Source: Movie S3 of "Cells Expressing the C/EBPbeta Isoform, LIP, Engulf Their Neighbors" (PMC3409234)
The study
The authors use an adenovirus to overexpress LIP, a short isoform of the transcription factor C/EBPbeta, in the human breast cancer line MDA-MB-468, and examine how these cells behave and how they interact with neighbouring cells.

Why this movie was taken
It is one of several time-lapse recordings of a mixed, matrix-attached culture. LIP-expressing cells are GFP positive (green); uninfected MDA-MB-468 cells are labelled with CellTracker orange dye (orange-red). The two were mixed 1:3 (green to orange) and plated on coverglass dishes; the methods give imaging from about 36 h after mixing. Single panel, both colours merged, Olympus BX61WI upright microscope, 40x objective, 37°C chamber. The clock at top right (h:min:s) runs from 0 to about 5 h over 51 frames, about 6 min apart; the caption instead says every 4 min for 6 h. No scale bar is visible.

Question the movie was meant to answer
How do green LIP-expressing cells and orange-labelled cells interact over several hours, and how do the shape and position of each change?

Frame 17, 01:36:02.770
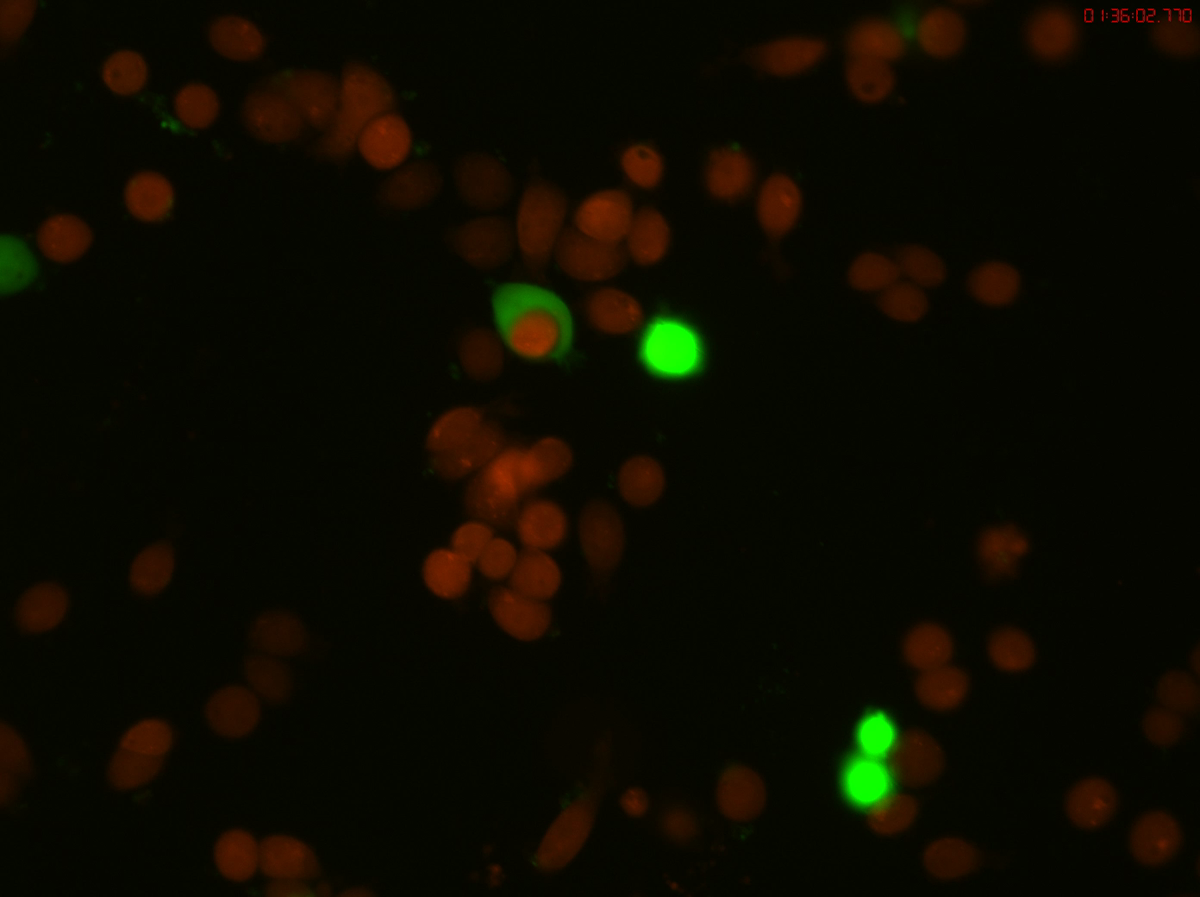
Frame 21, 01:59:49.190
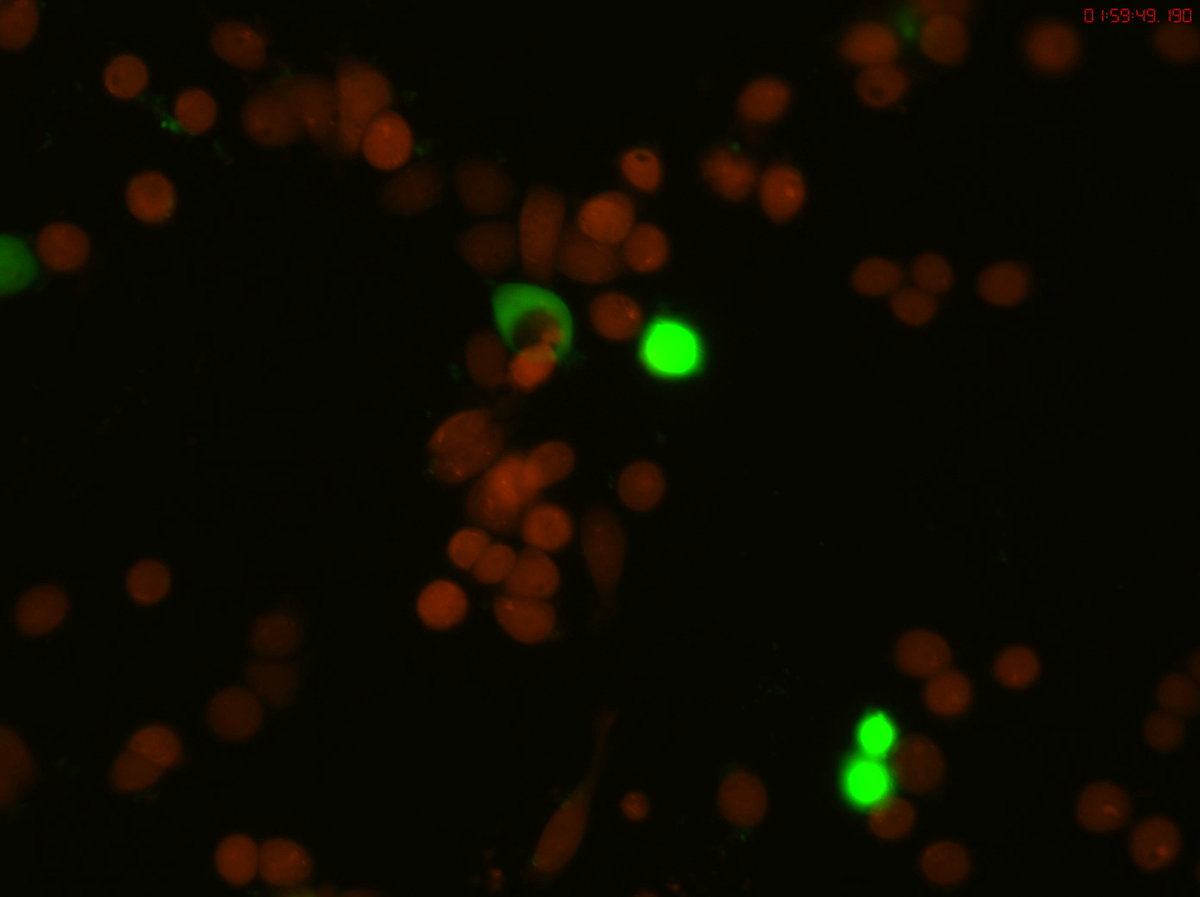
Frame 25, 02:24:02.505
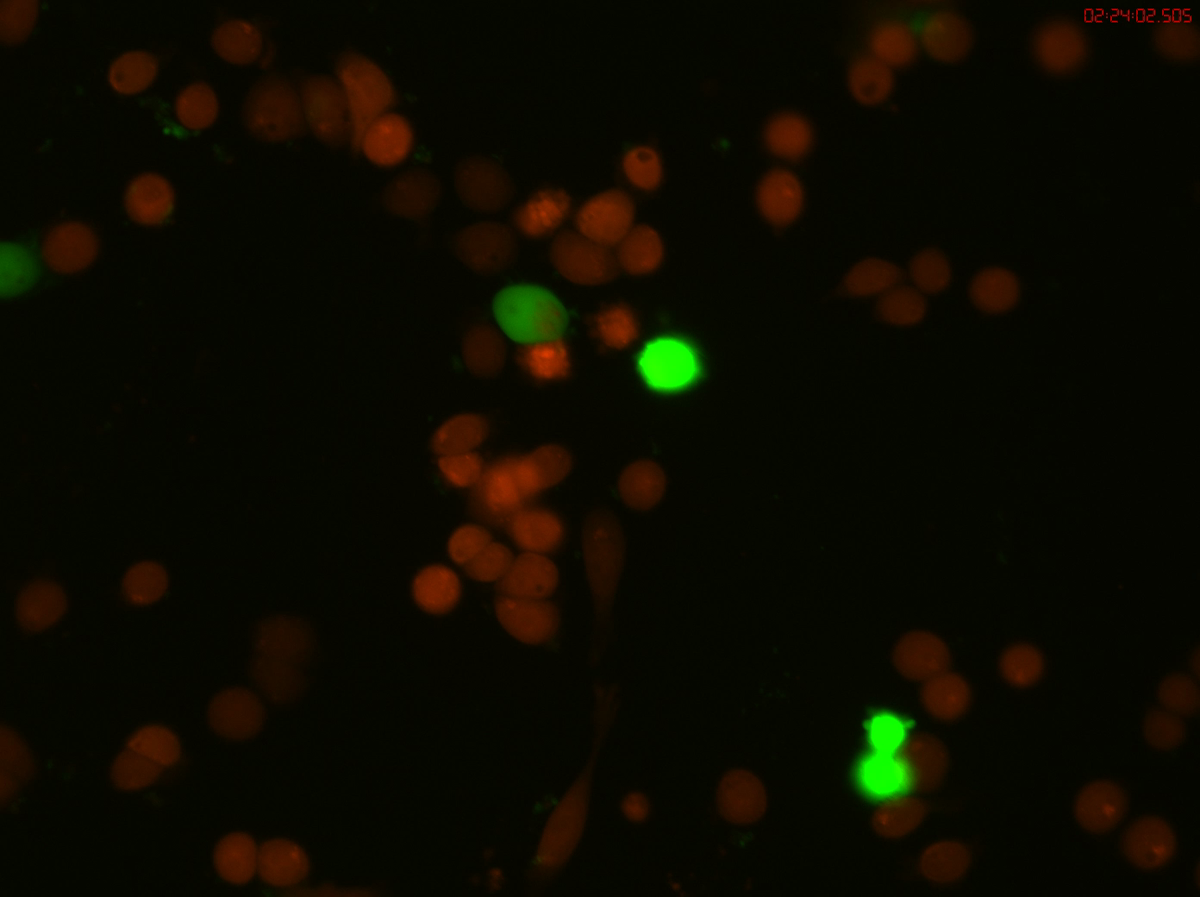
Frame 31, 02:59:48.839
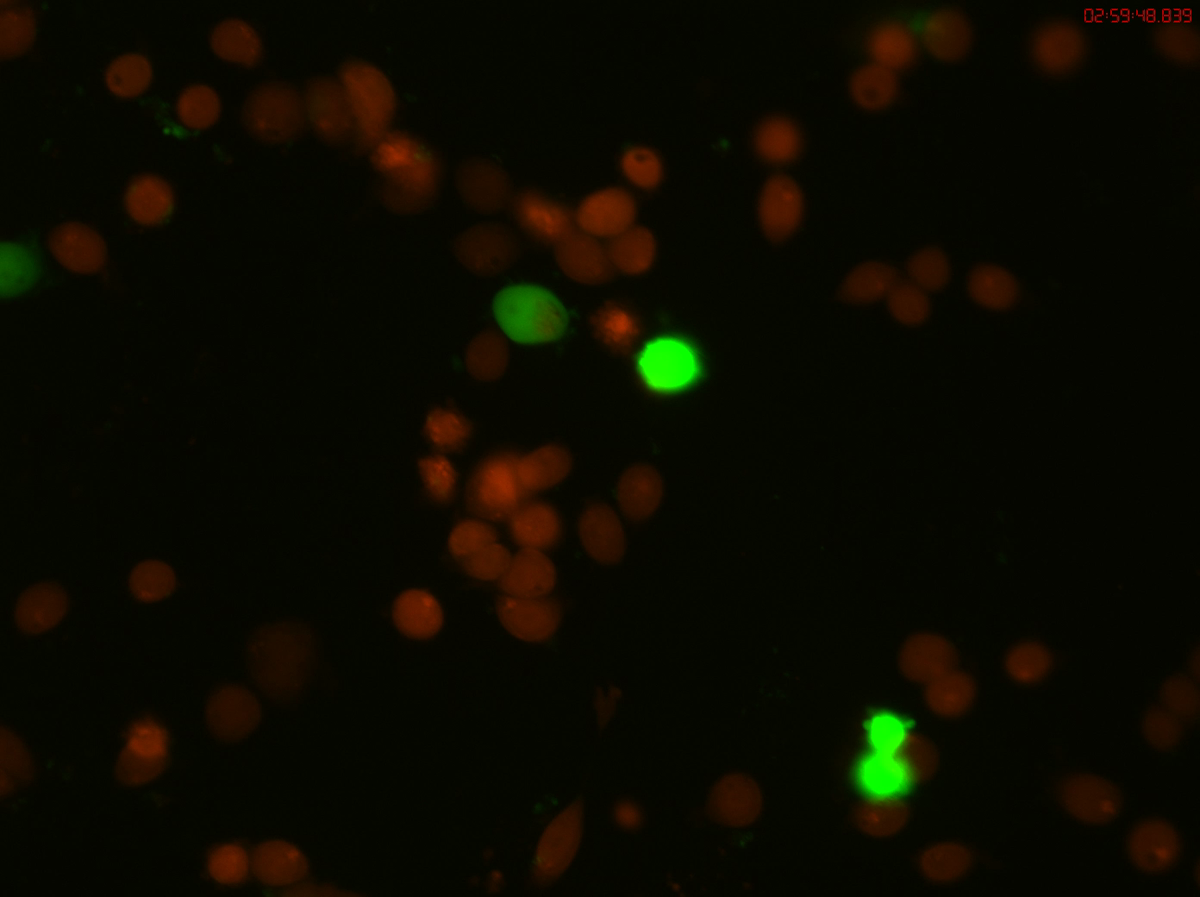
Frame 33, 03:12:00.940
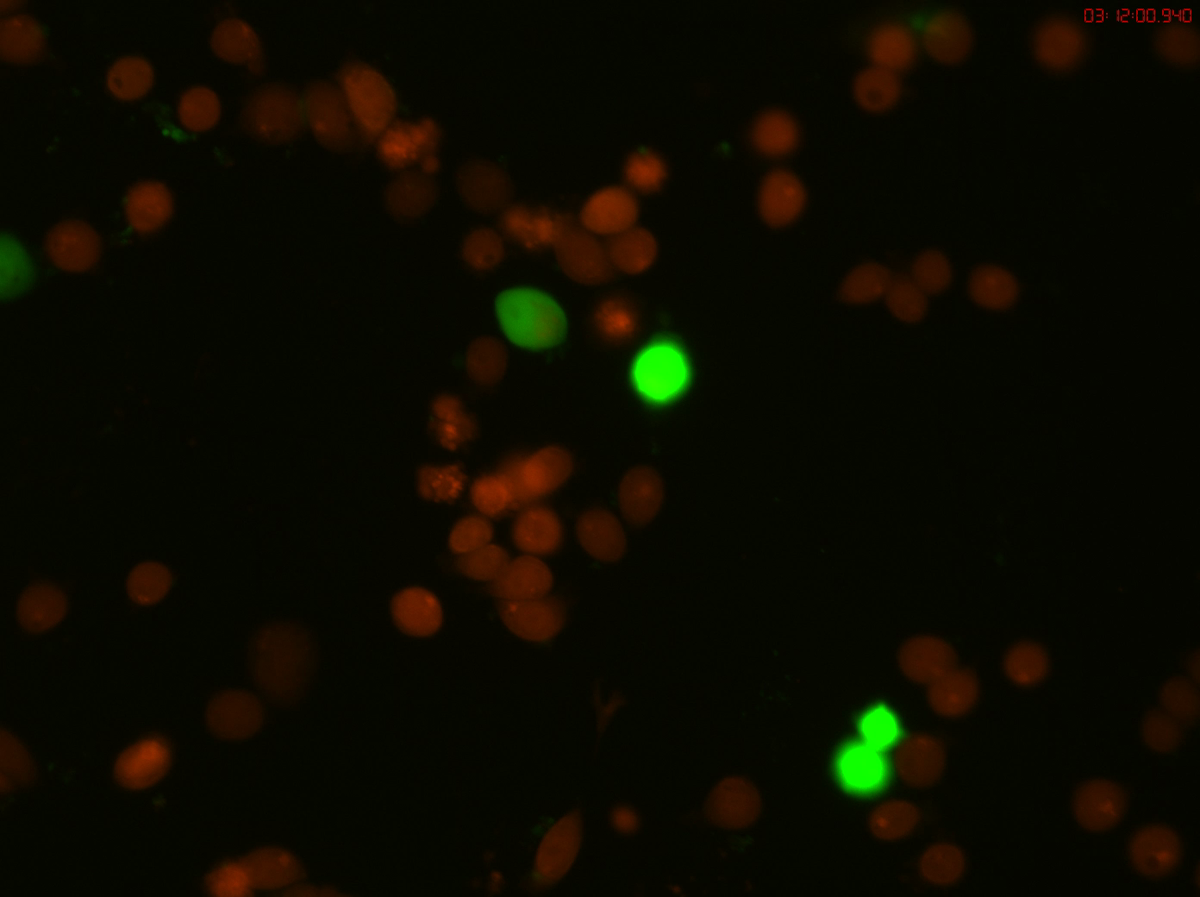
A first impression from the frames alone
Enclosed uninfected cell leaves its LIP host through a pinched opening, in pieces, and blebs and detaches soon after. The dyed cell fills a low-GFP cavity until about 1:42, shifts by 1:48, and is hourglass-shaped at the host rim by 2:00. It is lobed by about 2:06, carries a large round bleb at 2:30, and is gone by 3:00. In published entosis, inner cells are usually digested or escape looking healthy. Partial exit, followed at once by blebbing, suggests something else: expulsion of a dying guest, bleb-driven escape, or tearing of a cell already caught by its host. The host's faint outline in the dye picture fills the cavity within one or two intervals, so host contraction may have helped push the guest out. The order of blebbing and exit is not resolved at 6 min.

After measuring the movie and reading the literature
Swallowed cell exits while blebbing, leaving dye behind
In one recorded event, a cell lodged in a cancer cell squeezed out of one side, already bubbling like a dying cell when its front was first seen outside, left roughly a tenth of its dye signal with the host, and was gone within about an hour.

What cannot be tested comes first: this file has no caspase reporter, no z-stack, no membrane or vacuole marker and 6-min steps. The type of death, full enclosure and the cause of exit are therefore untested. The event is one pair, 1 of 1 followed here and 0 of 3 in the other live movies sampled.

What is seen: a dyed cell sits in a cavity of a dim LIP-expressing host, round and smooth for over 1 h 30 min. By 1:48 it shifts. At 1:54 a beaded lobe has crossed the host's lower edge while the part inside is smooth. At 2:00 most of it is outside with a narrow neck; at 2:06 the neck is gone and the outer body is blebbed. It shows a large bleb at 2:30, defocuses and is gone by 3:00. The first reader's description holds.

A dyed patch, roughly 12% of the guest's signal at 2:24 and 8% at 3:12, stays with the host and moves with it while a neighbour barely moves. The percentages are uncalibrated, total dye is not conserved, some dyed material was visible beside the guest before exit, and GFP is not excluded at the patch by 3:12. Torn fragments are the likeliest reading, not a proven one.

One artefact matters. The green picture is renewed only every eighth frame, so the empty green cavity at 2:00-2:18 and its sudden closure are not real. The host's faint outline in red fills by 2:00-2:06. Host contraction before exit cannot be timed. At true green times the wall on the exit side was bright at 0:00, thin at 0:48 and thin but measurable at 1:36.

Why it left is inference. By eye at least five other dyed cells, not in a host during the movie, bleb in the same field by about 2:55, one by 1:48-1:54. I think the guest joined this death-like wave and came out of a thin-walled or open pocket by its own contraction (about 50%). Injury during a live squeeze (20%), host expulsion (15%) and no true enclosure (15%) remain.

The paper reports the release as 'escapes or is expelled' and suggests that escaped cells may leave traces. Exit is known elsewhere: 4 of 13 in attached MCF7, and 12-18% in a review that also describes a switch to apoptosis. What is left as new is the combination of blebbing, neck and retained dye, in a single event.

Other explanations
1. Live squeeze through a narrow opening, injury, then death (about 20%). For: smooth until exit, smooth inner half, neck. Against: front already blebbed when first seen; other cells bleb with no squeeze seen.
2. Host-driven expulsion (about 15%). For: former cavity fills quickly in red. Against: nothing decisive; green is held during the key frames, so host contraction before exit is untestable.
3. Never enclosed: on, under or in a deep fold (about 15%). For: widefield, no z-stack; thin exit-side wall; patch not GFP-free later. Against: a GFP rim all round at frames 1, 9 and 17; dye moves with the host.
Field-wide stress or phototoxicity may be the trigger in any of these. A pure overlay artefact is excluded for the exit (red alone), but true for the empty green cavity.

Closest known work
Nearest: PMC3409234 itself (opened): same event, release and possible traces reported. Left as new: blebs on the part first seen outside, the neck, and dye remaining with the host, in one event.
PMC5624876 (passages opened): attached MCF7, 4 of 13 inner cells exited; cites that a small part of inner cells die by apoptosis, not found in A431. Differs: no exit in pieces in passages read.
PMC9102690 (passages opened): 12-18% of inner cells released, looking normal; death can switch to apoptosis when autophagy or lysosomes fail. Differs: treated as separate fates.
PMC7822940 and PMC3824662: not opened, search openings only; leads, not tests.

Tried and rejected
Timing cavity closure from GFP: rejected, green is held for 8 frames. GFP-hull residual dye: same fault plus guest glare; replaced by red-only measurement, whose host-level sample is contaminated in frames 2-11 and 17 and not used there, so a small pre-exit patch could have been missed in those frames. Fixed-centre rim profile: confounded by host shape; replaced by guest-edge profiles. Automated bleb count: failed its positive control; bleb counts are by eye. Host-edge tracking: hit its window limit; host motion judged from the pictures.

